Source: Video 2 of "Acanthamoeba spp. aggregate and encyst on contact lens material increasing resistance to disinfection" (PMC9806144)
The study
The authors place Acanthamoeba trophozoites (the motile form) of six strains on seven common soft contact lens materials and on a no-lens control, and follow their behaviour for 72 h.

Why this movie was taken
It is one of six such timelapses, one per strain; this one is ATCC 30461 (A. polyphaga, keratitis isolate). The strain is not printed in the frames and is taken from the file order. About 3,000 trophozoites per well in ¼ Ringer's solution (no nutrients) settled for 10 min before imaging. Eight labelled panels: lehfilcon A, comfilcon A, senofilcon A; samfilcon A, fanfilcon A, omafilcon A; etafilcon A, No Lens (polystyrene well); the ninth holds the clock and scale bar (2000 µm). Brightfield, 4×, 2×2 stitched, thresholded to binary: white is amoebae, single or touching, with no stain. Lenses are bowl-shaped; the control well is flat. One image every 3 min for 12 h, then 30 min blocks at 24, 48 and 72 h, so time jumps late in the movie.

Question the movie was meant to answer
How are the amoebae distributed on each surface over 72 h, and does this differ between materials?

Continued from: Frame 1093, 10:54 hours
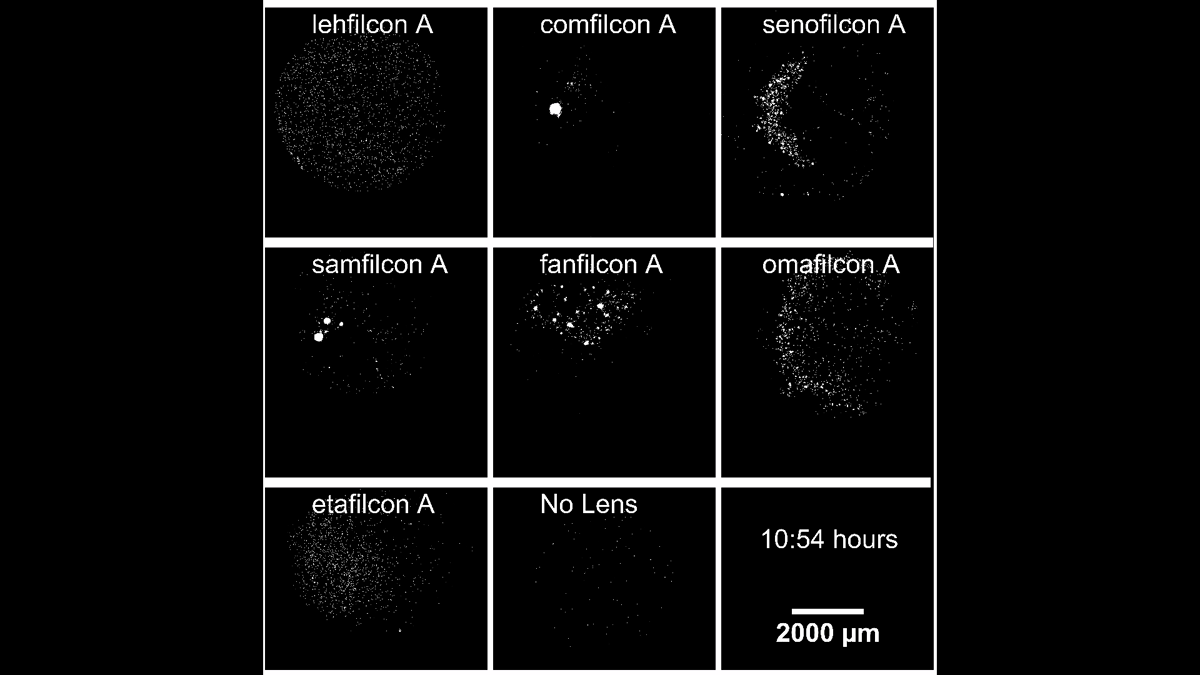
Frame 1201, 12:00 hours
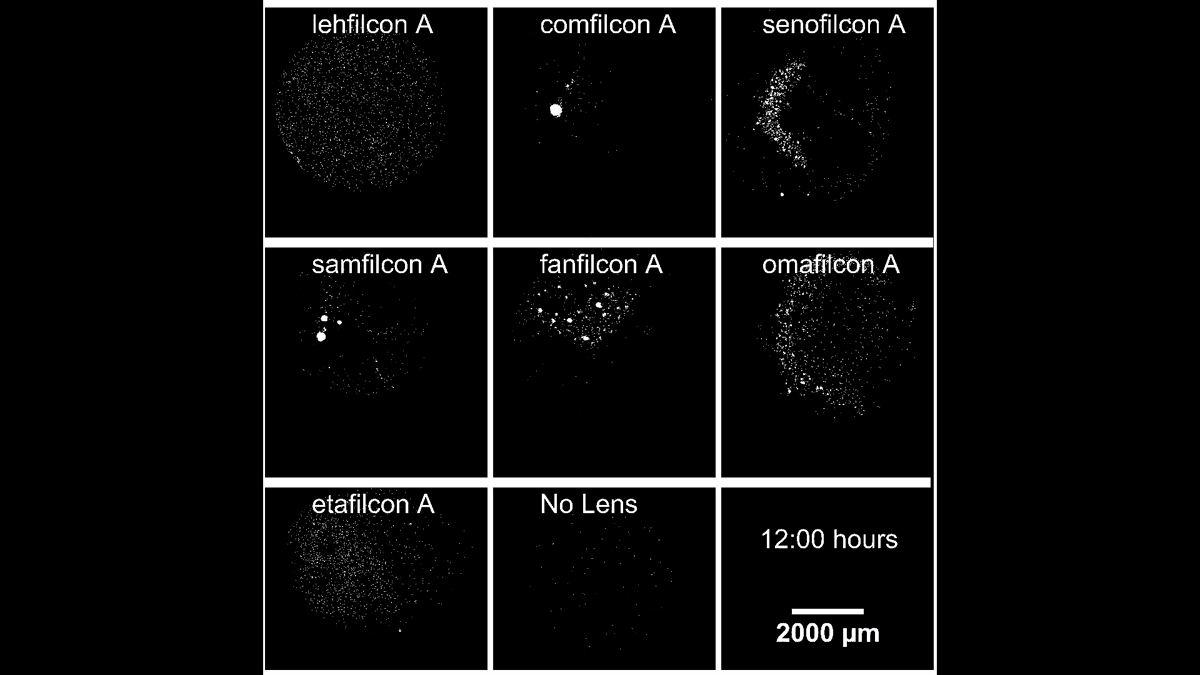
The amoebae are near a slow turnover at the end of the continuous recording: clumps form, shift and dissolve without another large sweep. Comfilcon A's main body stays compact, while loose cells beside it condense into a new small clump, so local capture still works where few free cells remain.

On samfilcon A the bodies pivot slightly but stay about 500-550 µm apart. The satellite makes no further approach to the upper body, so its earlier creep again looks like wandering rather than attraction.

Fanfilcon A's outer clumps drift inward by roughly 100-150 µm, about 2 µm/min, and the lowest one enlarges, while the main clump changes little. A few beads reappear along omafilcon A's lower band, qualifying my picture of steady loss: capture and escape coexist. Senofilcon A's band remains a crowd of small groups and single cells.

Etafilcon A's zone spreads further, as expected of weakly bound crawlers. Lehfilcon A and the sparse control barely change.

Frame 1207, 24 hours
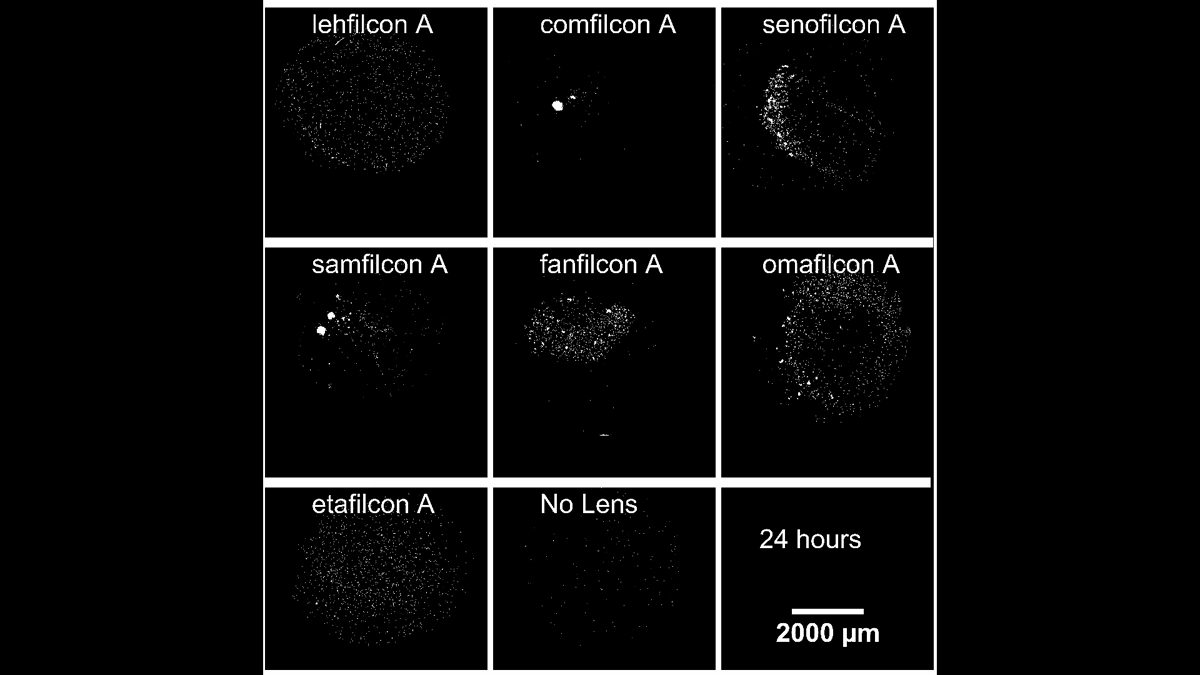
Over the unrecorded 12 h gap, escape has won wherever clumps were small, while the largest bodies endured. On fanfilcon A nearly all the clumps have dissolved into a crowded patch of mostly single cells, and about 40% more specks are detected, as expected if clumped cells come apart. The cells stay crowded yet no longer clump, suggesting that they have become less adhesive, perhaps through starvation or changes at the lens surface. Many amoebae probably still crawl, but lens movement or handling could have helped break up clumps.

Comfilcon A's main body persists with an outline about 30% smaller. Samfilcon A's two remain about 500 µm apart, while its satellite has been replaced by small groups, favouring stability in large aggregates.

Lehfilcon A stays dispersed but shows about 40% fewer specks, while the still sparse control shows nearly twice as many. Detachment or encystment could remove cells, but changes this abrupt across re-imaging may also reflect focus or threshold, so counts should not be compared across the gap.

Etafilcon A's cells now fill the lens almost evenly, as random crawling predicts. Senofilcon A's crescent thins as cells occupy its interior. On omafilcon A, cells fill the side opposite the old crescent while the centre stays sparse, leaving a broad ring with few clumps, so some bias remains there.

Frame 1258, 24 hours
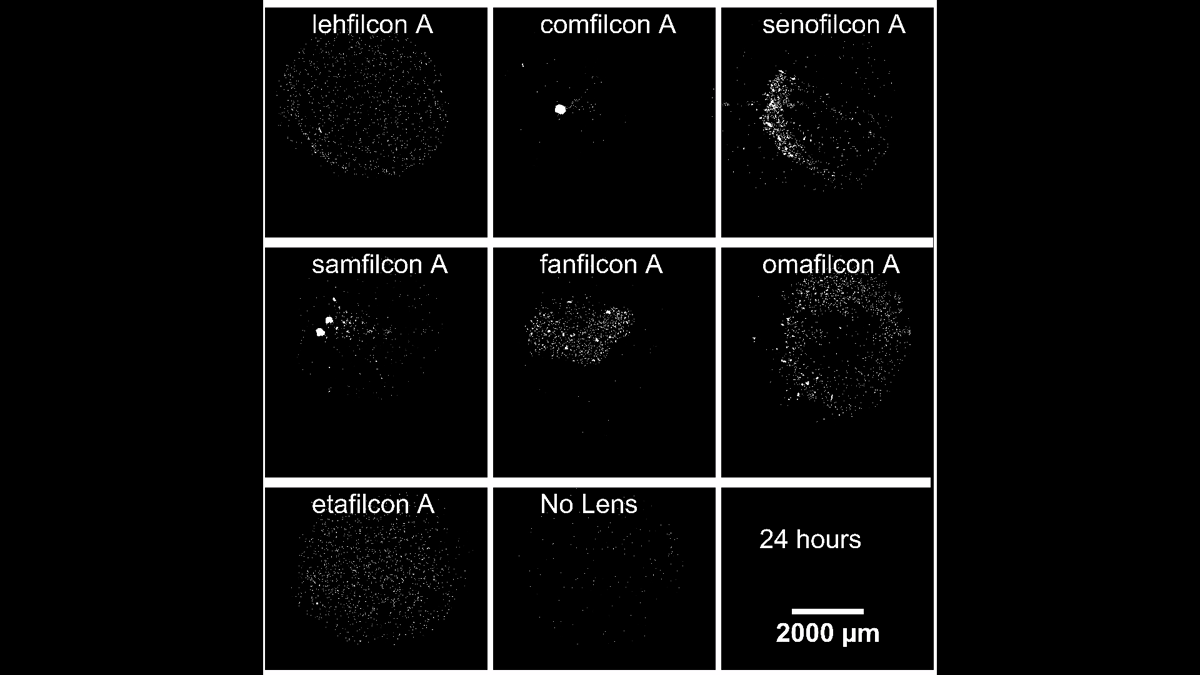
The amoebae can still crawl in groups and join others at 24 h, so starvation has not abolished aggregation. On comfilcon A the small clump, a few hundred micrometres from the main body, approaches and touches it about a third of the way through this 30 min block. It appears first as a bud, which swings clockwise around the body's edge within one or two images and is absorbed within about 6 min, so the body is probably turning or its edge cells are streaming. This limits my suggestion of reduced adhesiveness at 24 h to lenses such as fanfilcon A. It is the second capture by this body from the same side, where its loose cells lie, so both groups could have been moving down a shared slope rather than toward each other.

On samfilcon A the gap between the two bodies shrinks from about 500 to 400 µm, so it was not fixed. The small groups beside them loosen into single cells.

Fanfilcon A's crowded patch becomes indented along its upper margin without re-clumping, consistent with cells redistributing while staying mostly separate. Senofilcon A's crescent sharpens slightly; the ring on omafilcon A and the dispersed cells on lehfilcon A, etafilcon A and the control change little.

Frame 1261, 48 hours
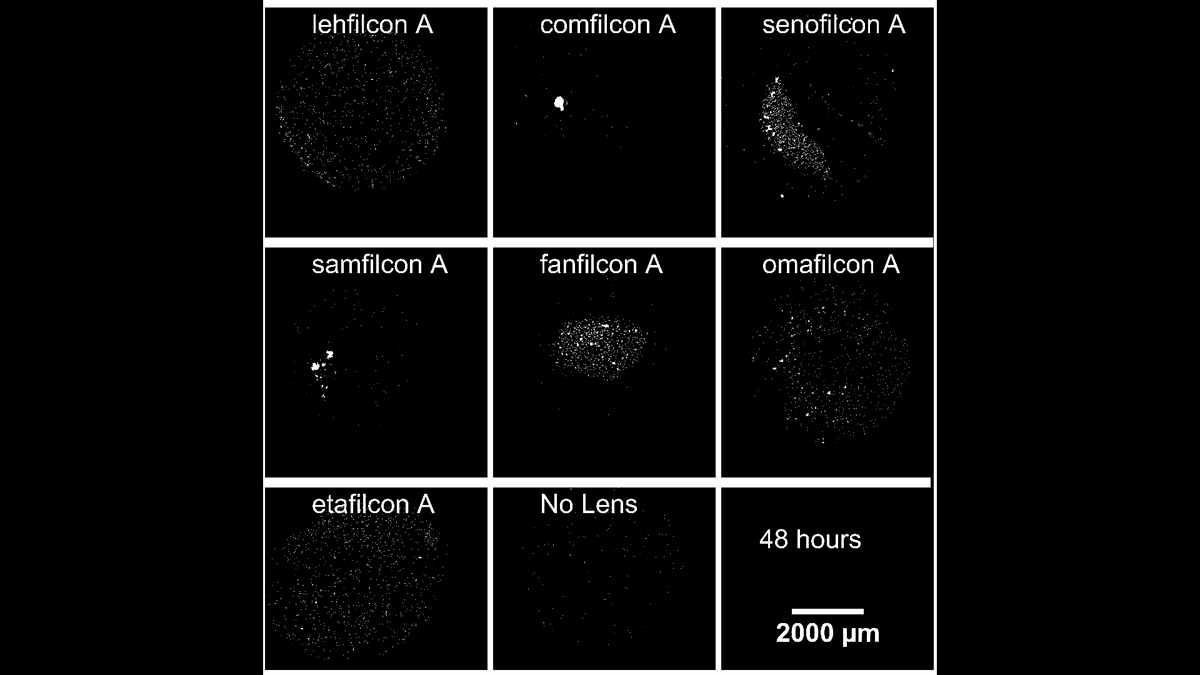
Over the unrecorded day, the amoebae sort into three lasting arrangements: compact aggregates, crowded patches of mostly separate cells, and open dispersal. Comfilcon A's body persists, slightly elongated with a small lobe. Samfilcon A's two bodies become ragged and smaller, with small clumps nearby, and sit about 530 µm apart again, so their approach at 24 h was not the start of fusion. Their irregular edges suggest weaker cohesion or cells leaving, while only about half as many free cells are detected around them.

Senofilcon A's crescent condenses into a sharply bounded band as its interior thins, reversing the earlier spread, and fanfilcon A's indented patch rounds into an oval. Crowding can therefore be maintained without tight clumping, perhaps by slope or a local cue.

Omafilcon A's ring thins toward the density of its centre, which does not refill, and about a quarter fewer specks are detected; the bias I inferred from the ring did not last, and cell loss or weaker detection may have helped erase it. Lehfilcon A, etafilcon A and the sparse control remain dispersed. No obvious rise in numbers suggests growth, as expected without food, and encystment cannot be judged from these outlines.

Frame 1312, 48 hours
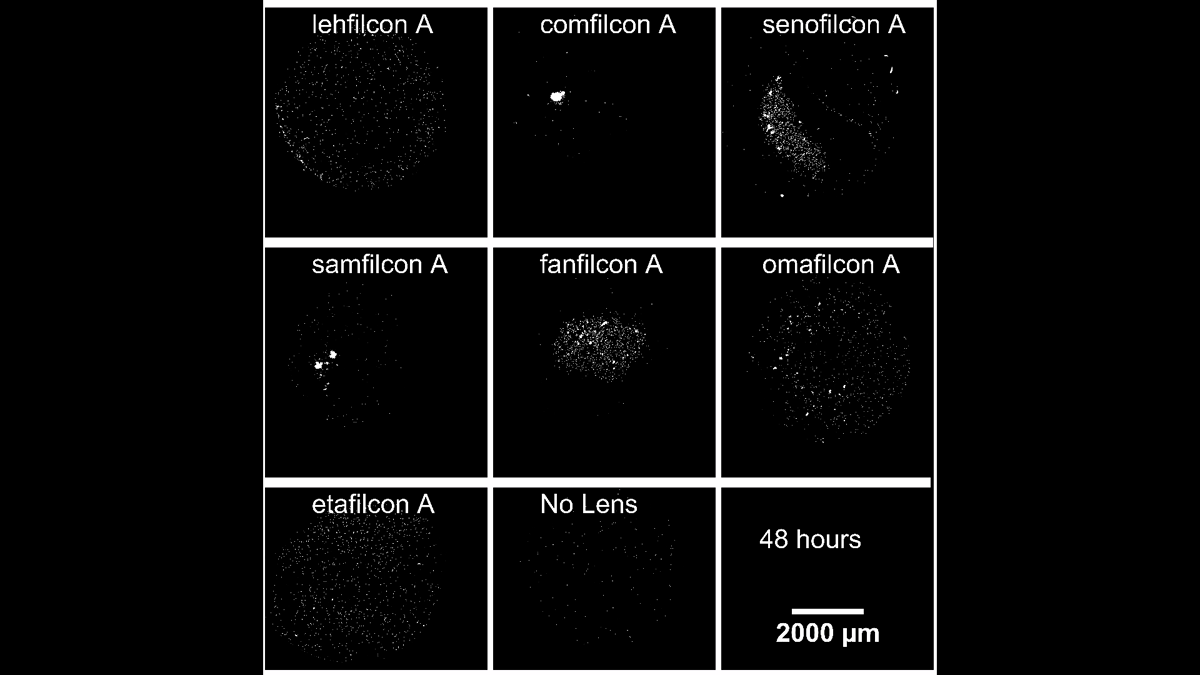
Comfilcon A's aggregate is still actively remodelling at 48 h, so its compactness does not mean its cells have gone quiet. Its small lobe travels clockwise from the lower side through the left and top to the right, about 270° in the 30 min block, while the body keeps roughly the same area. So steady a sweep, in the same direction as the bud at 24 h, suggests that the whole cohesive group turns at about 9° per minute, probably because its cells pull on the lens unevenly. The lobe could instead be withdrawn and rebuilt at new edges, or fluid could turn a loosely attached mass; the outline cannot separate these. The body also shifts by about 150-200 µm, but nearly all of this comes in the first few minutes, so it may be settling after the plate was handled.

Samfilcon A's two bodies stay about 500 µm apart and shift slightly together, which lens movement could explain, while the small clumps below them dwindle, again favouring persistence of larger groups. Senofilcon A's band and fanfilcon A's patch hold their shape as clumps within them rearrange slightly, so crowding persists without compaction. Omafilcon A, lehfilcon A, etafilcon A and the sparse control remain dispersed.

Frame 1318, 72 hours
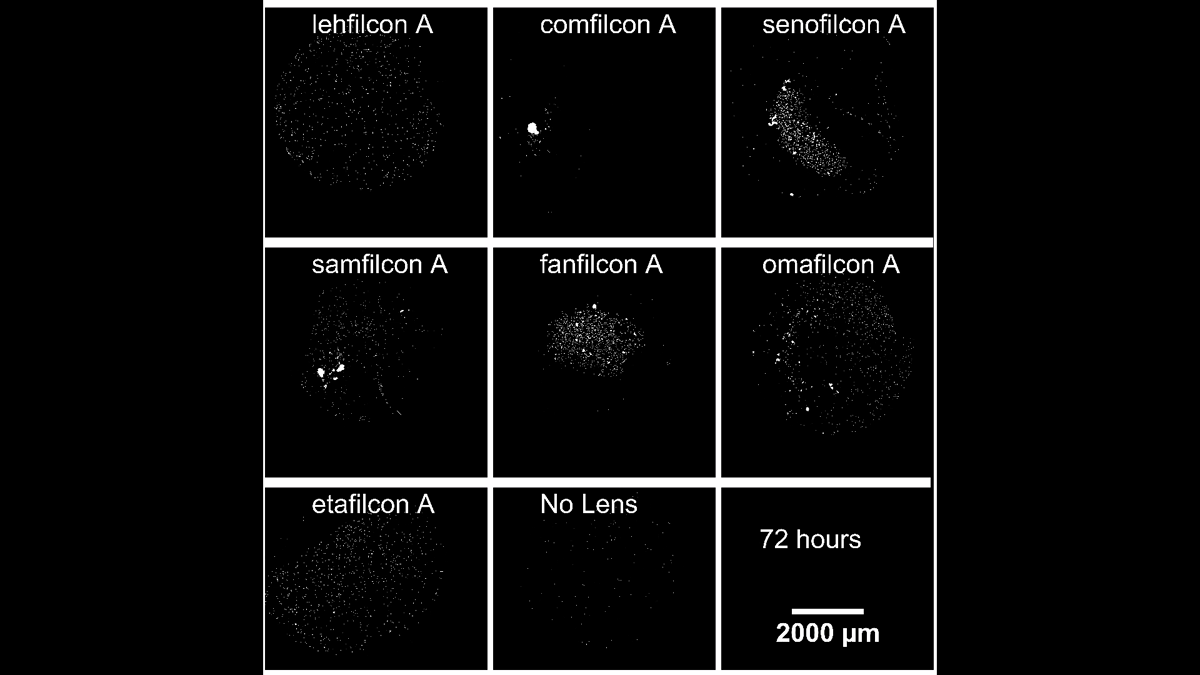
The amoebae keep the three arrangements seen at 48 h across another unrecorded day, so these are durable states, though their cells still redistribute. Comfilcon A's body stays about 300 µm across but lies roughly 1.1 mm away, with loose cells now close around it. Lens movement, sliding or group crawling could explain the shift.

On samfilcon A, the two bodies remain about 550 µm apart with outlines no smaller than at 48 h, while detected single cells more than double across the lens. Without food, growth is unlikely, but undiminished bodies give no direct support for release from them. Cells could have left hidden layers, or a change in lens position or focus could have brought previously missed cells into view.

Senofilcon A's band and fanfilcon A's patch stay crowded but uncompacted, with their most prominent clumps now at the margins. Senofilcon A's isolated spot, probably debris, moves the same way as its band, so lens shift explains part of the displacement. Omafilcon A and etafilcon A thin on one side, so they are open but not uniform, and etafilcon A shows about a fifth fewer specks; lehfilcon A stays dispersed and the control sparse. Whether these cells are still trophozoites or have encysted remains unknown.

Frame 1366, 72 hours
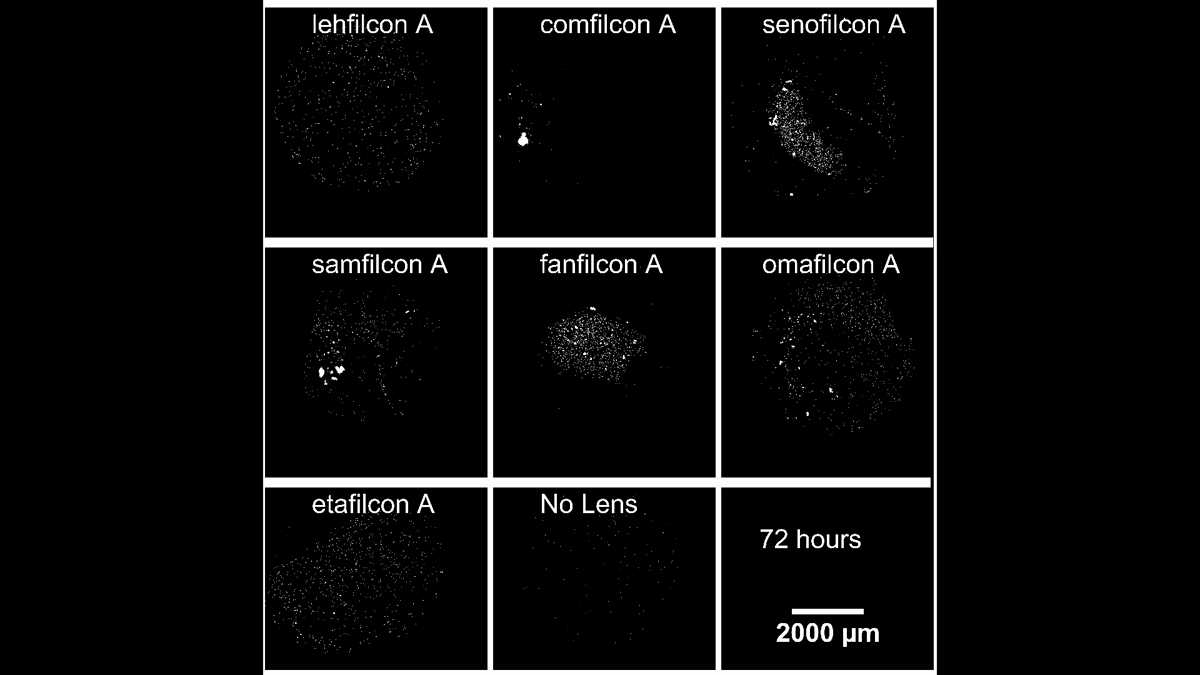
Comfilcon A's aggregate stays mobile and cohesive at 72 h, so three days without food have not made it inert. It jumps about 360 µm between the first two images, some 120 µm/min and far beyond crawling, while the other lenses' patterns move much less. It therefore probably slides or is carried, perhaps settling after the plate was handled. The body then stays near one place while its lobe passes clockwise from the right through the lower side and left to the top, repeating the sense of turning seen at 48 h and supporting rotation or continual edge remodelling.

A second mass abruptly appears about 1.1 mm away within one image interval, holds its position, dwindles in steps over about 12-15 min and disappears without merging. This is too fast for local gathering, so a clump that drifted in and came apart, or debris, is likelier.

Samfilcon A's bodies remain separate, and senofilcon A's band and fanfilcon A's patch stay crowded with minor rearrangement. Lehfilcon A, omafilcon A and etafilcon A stay open, and the control sparse. These arrangements differ among lenses, but single wells cannot assign them to material alone.

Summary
Starved Acanthamoeba crawl, meet and either stick or part; what they build reflects the balance between gathering, cohesion and escape. At 00:00 the cells are scattered, and more come into detection over the first hour or so, for several hours on lehfilcon A. From 00:36 to 02:18 they collect into rings, arcs and bands on most lenses, too directionally for random crawling alone; lens slope, flow or a chemical cue could add the bias. Clumps form where cells are packed, first on fanfilcon A (01:03), then on comfilcon A, samfilcon A, senofilcon A and omafilcon A. By 04:00-07:27 the largest round up, probably because cells grip one another more strongly than the lens, while small beads fray from about 05:00. By 24 h fanfilcon A's clumps have loosened into a crowded patch. Comfilcon A's body still captures a clump at 24 h, and its lobe sweeps around it in one direction at 48 and 72 h, as if the group turns. Lehfilcon A and etafilcon A cells crowd temporarily, then disperse.

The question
The movie answers partly. Distribution clearly differs between wells. Comfilcon A holds one compact aggregate and samfilcon A two main ones (09:12, 24 h), with samfilcon A's ragged from 48 h. Senofilcon A keeps a crescent and fanfilcon A changes from clumps to a crowded patch (09:12 to 72 h). Omafilcon A goes from a beaded arc (02:18) to a ring (24 h), which thins to mostly open cells. Lehfilcon A, etafilcon A and the control lack large aggregates. Material is a plausible cause, but here there is one well per surface, curvature and detected density differ, and the control is flat and sparse. The companion movies of strains ATCC 30010 and 50370 strengthen part of the case: in both, comfilcon A carries lasting clumps, lehfilcon A does not, and a better-populated control stays dispersed. Outcomes on fanfilcon A and senofilcon A differ with strain. Long gaps hide the late transitions, detected numbers jump across them, and binary outlines cannot count piled cells.

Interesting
Crowding and clumping separate. Etafilcon A's crowded band and zone (02:18, 07:27) disperse, whereas comfilcon A's ring compacts. Surface chemistry may set the balance between cell-cell and cell-lens adhesion. In the authors' transfer movie, an aggregate made on comfilcon A and moved to lehfilcon A loses most of its cells by crawling, leaving a small rounded core, so cohesion can be undone after the surface changes. I am fairly confident in the contrast, less in the cause, since the move itself disturbs cells. Test flat discs of each material at matched densities, measuring detachment force and contact duration.

Aggregate size may also govern survival: small clumps on omafilcon A and fanfilcon A dissolve while comfilcon A's body lasts to 72 h. Fewer edge cells may mean less escape, but material is confounded with size. Make aggregates of set sizes on one material and track labelled cells leaving.

Fanfilcon A's and senofilcon A's cells stay crowded without compacting, within fairly sharp borders (48 and 72 h). A local cue, slope, reduced motility or encystment could hold them. I am confident in the pattern, unsure of the mechanism. Track cells at higher magnification, stain cyst walls with calcofluor white, and tilt or flatten the lens.

